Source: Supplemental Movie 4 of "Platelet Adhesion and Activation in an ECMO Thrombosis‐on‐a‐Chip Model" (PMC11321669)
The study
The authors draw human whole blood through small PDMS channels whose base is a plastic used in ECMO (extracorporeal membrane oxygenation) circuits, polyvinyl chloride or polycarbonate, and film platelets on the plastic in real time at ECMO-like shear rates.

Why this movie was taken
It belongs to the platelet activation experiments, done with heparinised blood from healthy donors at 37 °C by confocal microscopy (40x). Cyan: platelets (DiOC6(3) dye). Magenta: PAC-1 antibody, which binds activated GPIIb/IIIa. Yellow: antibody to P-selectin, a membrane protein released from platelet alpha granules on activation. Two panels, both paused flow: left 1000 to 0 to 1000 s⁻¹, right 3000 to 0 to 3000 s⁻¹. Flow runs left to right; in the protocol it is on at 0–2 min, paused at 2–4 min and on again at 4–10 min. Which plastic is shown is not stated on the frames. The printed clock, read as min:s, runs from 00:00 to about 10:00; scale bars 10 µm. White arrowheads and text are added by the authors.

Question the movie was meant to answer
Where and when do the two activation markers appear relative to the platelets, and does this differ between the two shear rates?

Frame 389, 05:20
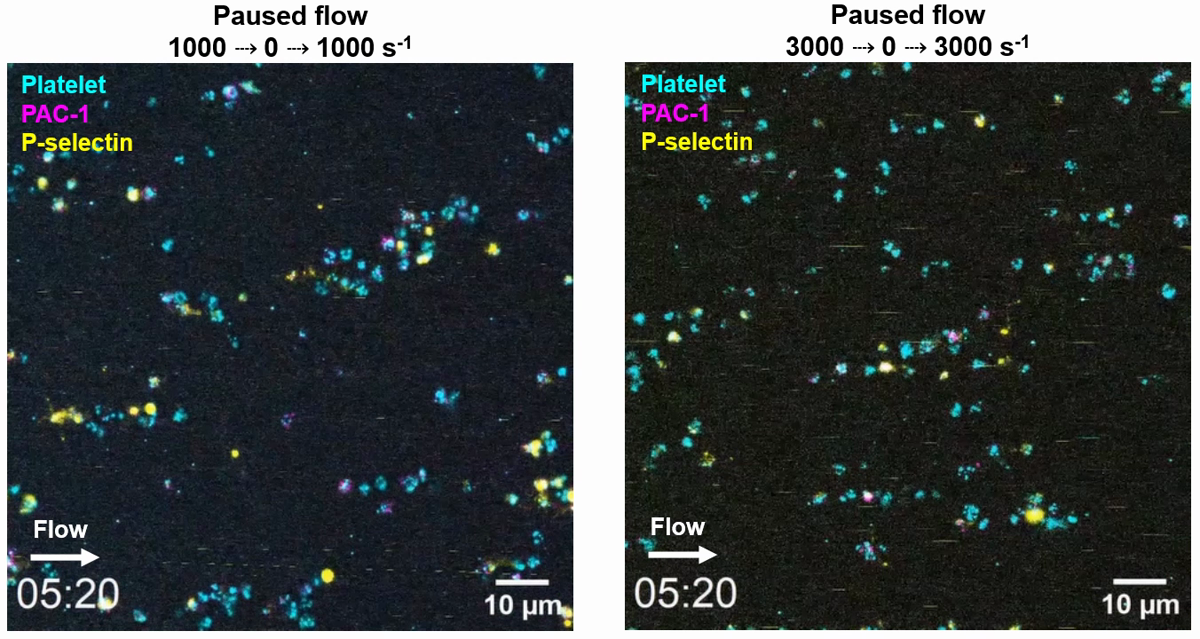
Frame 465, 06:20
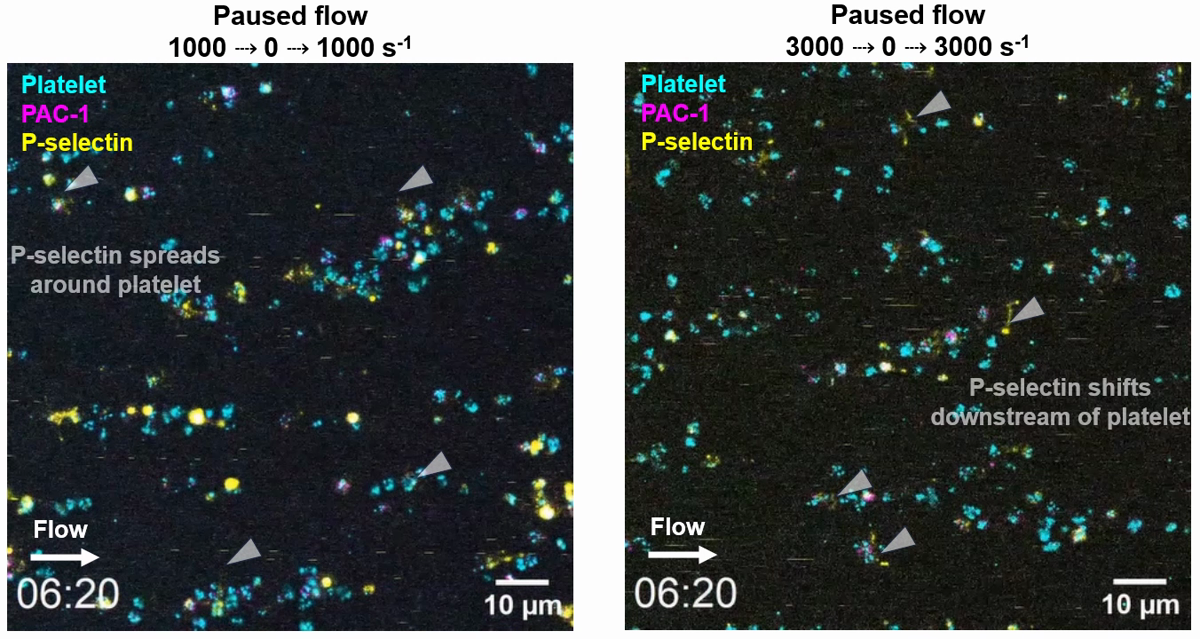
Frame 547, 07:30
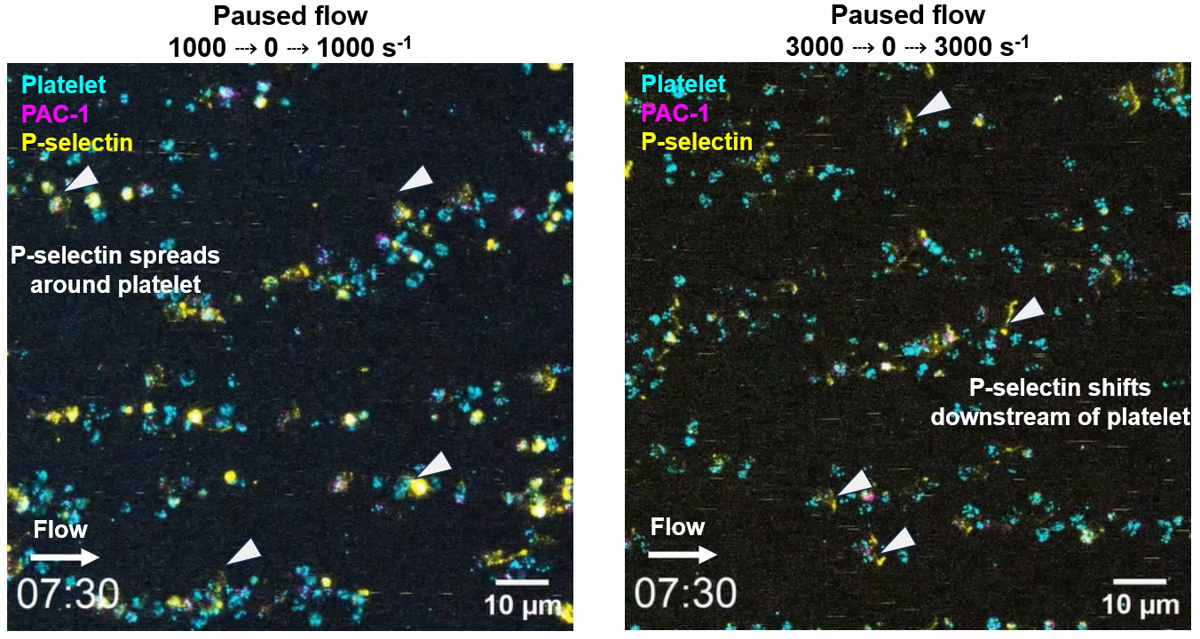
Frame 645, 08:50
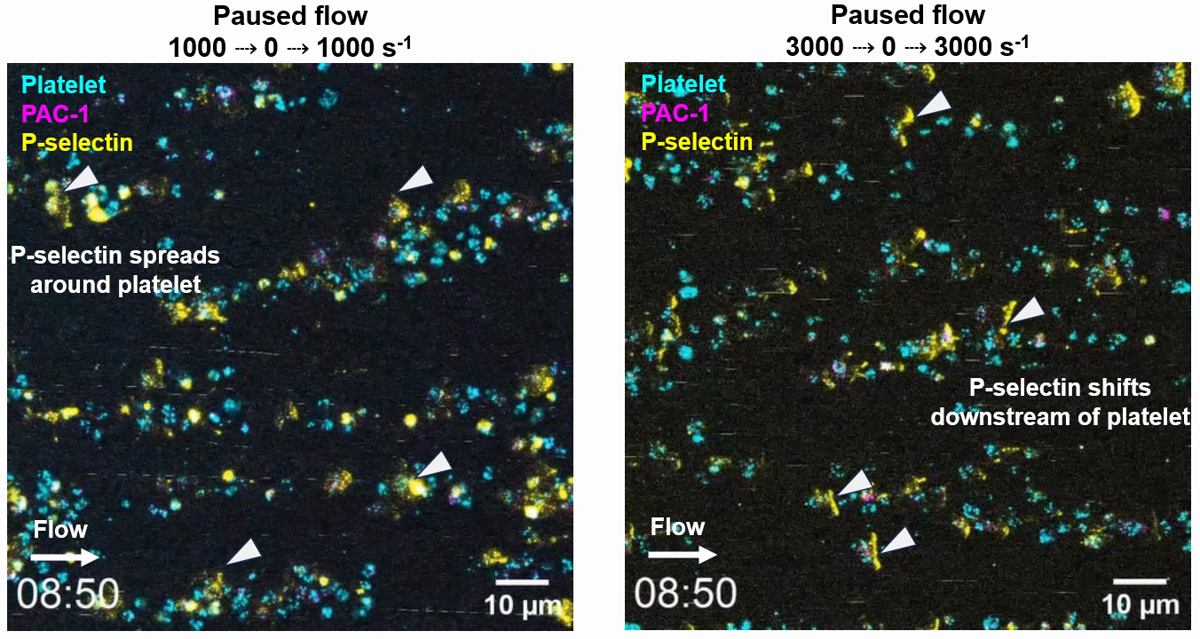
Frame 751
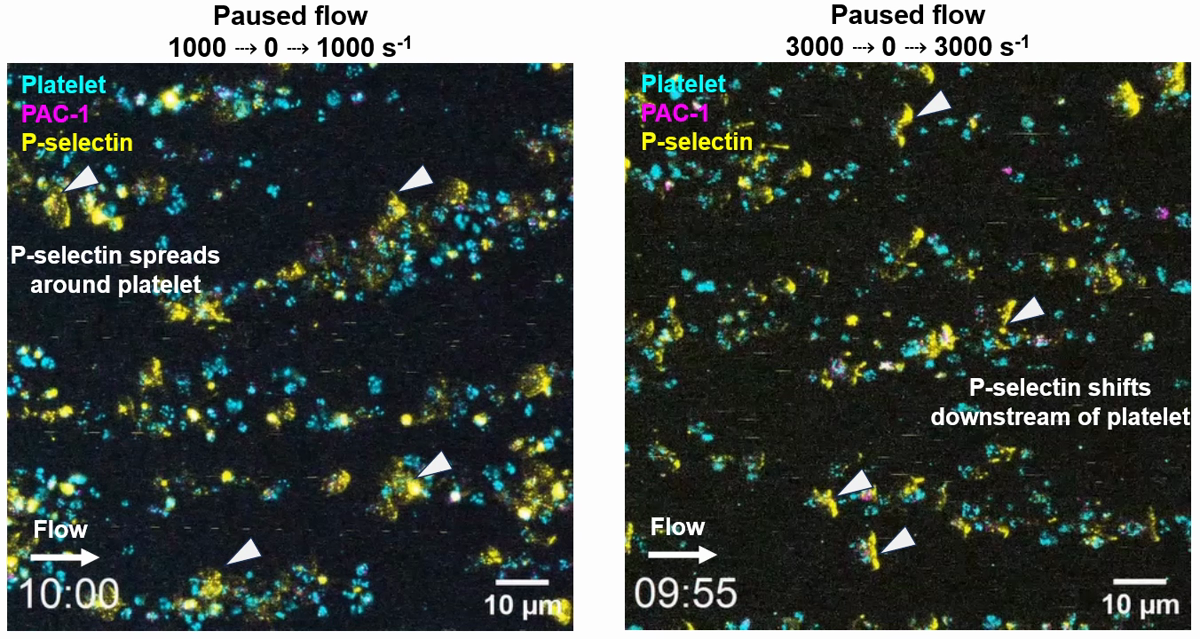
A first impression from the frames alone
P-selectin collects in stationary arcs lying across the flow on the downstream side of platelets. Seen: from about 06:50 P-selectin sits downstream of the platelet dye. It forms short bars across the flow that hold position and thicken to the end. Established: passive membrane tethers under drag trail along the flow. Inference: P-selectin is trapped at an anchored downstream membrane margin, perhaps swept there by drag or released there by polarised secretion. At 1000 s⁻¹ similar crescents fill into patches, so shear may prevent or delay the spread.

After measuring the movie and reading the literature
P-selectin bars form crosswise behind some platelets
In fast-flowing blood, an activation protein gathers in short bars lying across the flow beside a few stuck platelets, which the authors already report; one of the four marked bars formed when a separate spot was drawn back toward the cell and joined another.

When platelets stick to plastic under fast flow, a few come to carry a short bar of P-selectin lying across the flow. The authors report this in their text, figure and movie labels, and suggest that granules are released preferentially at the leading edge. It is not a new finding.

The bars are real but few. Of four structures the authors arrow at 3000 s⁻¹, three end close to crosswise. Only two measure clearly downstream of the dye; in the other two, neighbouring platelets make the side unresolvable.

Two parts of the first reader's account do not hold. First, the bars do not all hold position from 06:50. In the lowest cell, two spots are present well before that. The downstream one stays put, then its far edge retreats 1.5 µm toward the platelet between frames 531 and 591 while it turns, and it fuses with its partner. Drift runs the other way. This is one of four. Another bar appears in place, one spot of the top structure stays still, and a line at 1000 s⁻¹ moves downstream.

Second, I could not show that P-selectin generally sits downstream. Isolated platelets at 3000 s⁻¹ split 16 downstream to 14 upstream, and crosswise objects split 4 to 5. The tests are weak: platelets are crowded, and a control axis that should be neutral was not. Crosswise elongation exceeds chance in both panels at the end, at two of three thresholds, while the dye does not; seven of twelve yellow tests pass against one of twelve for dye, uncorrected. So the orientation is not clearly special to high shear.

The mechanism is untested, since no membrane, actin or granule marker was used and flow was never reversed. My inference is that dye-free platelet membrane attached at points fills with P-selectin, with pulling in at least the lowest cell. Filopodia that extend and retract are known on fibrin and on static coated surfaces. Local secretion, drag onto an anchored edge, and an unseen spread body all remain open, and the counter-cases favour no single one.

The other three movies carry no P-selectin, and Figure S8 plots only areas. What is left beyond the paper is small: the path of one bar, which does not fit the phrase 'shifted downstream', and a null count for side. A membrane dye with actin, reversal of flow after bars form, and blebbistatin would separate the explanations.

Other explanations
1) Authors: preferential alpha-granule release at the leading edge. For: P-selectin is a granule protein, and the second bar brightens in place. Against: the lowest's first spots lie outside the dyed core and one moves in; no granule label. 0.2.
2) First reader: drag sweeps surface P-selectin to an anchored margin. For: 2 of 4 measured downstream; the 1000 s⁻¹ line moves downstream. Against: retreat in the lowest; no field-wide downstream bias; crosswise objects also at 1000 s⁻¹. 0.2.
3) Dye marks only part of the platelet, so the bar is one edge of an unseen spread body. For: the 1000 s⁻¹ cell shows a line, then a filled patch. Overlaps with the best explanation; not excluded.
4) Captured fragments or strings. Heparin-DNA polymers lie on platelets but lengthen with shear and, among heparin-binding proteins assessed, contained only histones. 0.1.
5) Drift, channel offset or display. Drift is opposite to the retreat. Brightness is a display value, so position and shape are safer. 0.05.

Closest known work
PMC11321669 (source, opened): the same crosswise downstream streaks, with a secretion reading. Left as new: only the frame-by-frame path of one bar (1 of 4), the two-spot start (2 of 4) and the null side count. PMC5668372 (opened at passages): filopodia extend, retract and pull fibrin; no P-selectin map seen. PMC7281675 (opened at passages): transient filopodia, then spreading, static; no P-selectin map seen. PMC8204100 (opened at passages): shear enhances P-selectin translocation on VWF-A1; no within-platelet location seen. PMC6722823 (opened at passages): sulfatide hot-spots on activated platelets; not arcs. PMC6892814 (opened at passages): heparin-DNA strings; rival. PMC9156680 (opening only): P-selectin becomes partly immobile after release, in endothelial cells.

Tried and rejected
Whole-panel registration was contaminated by fixed arrows and text, so redone masked. Long-range yellow-dye sums were unstable, replaced by block bootstrap and isolated platelets: both null. Whole-bar centroid motion mixes growth with movement, so spots were tracked separately, which cut the retreat to one clear case and exposed counter-cases. PAC-1 asymmetry was too sparse. Two scripts failed. Searches gave no earlier P-selectin arc; a check-33 results were judged on openings only.

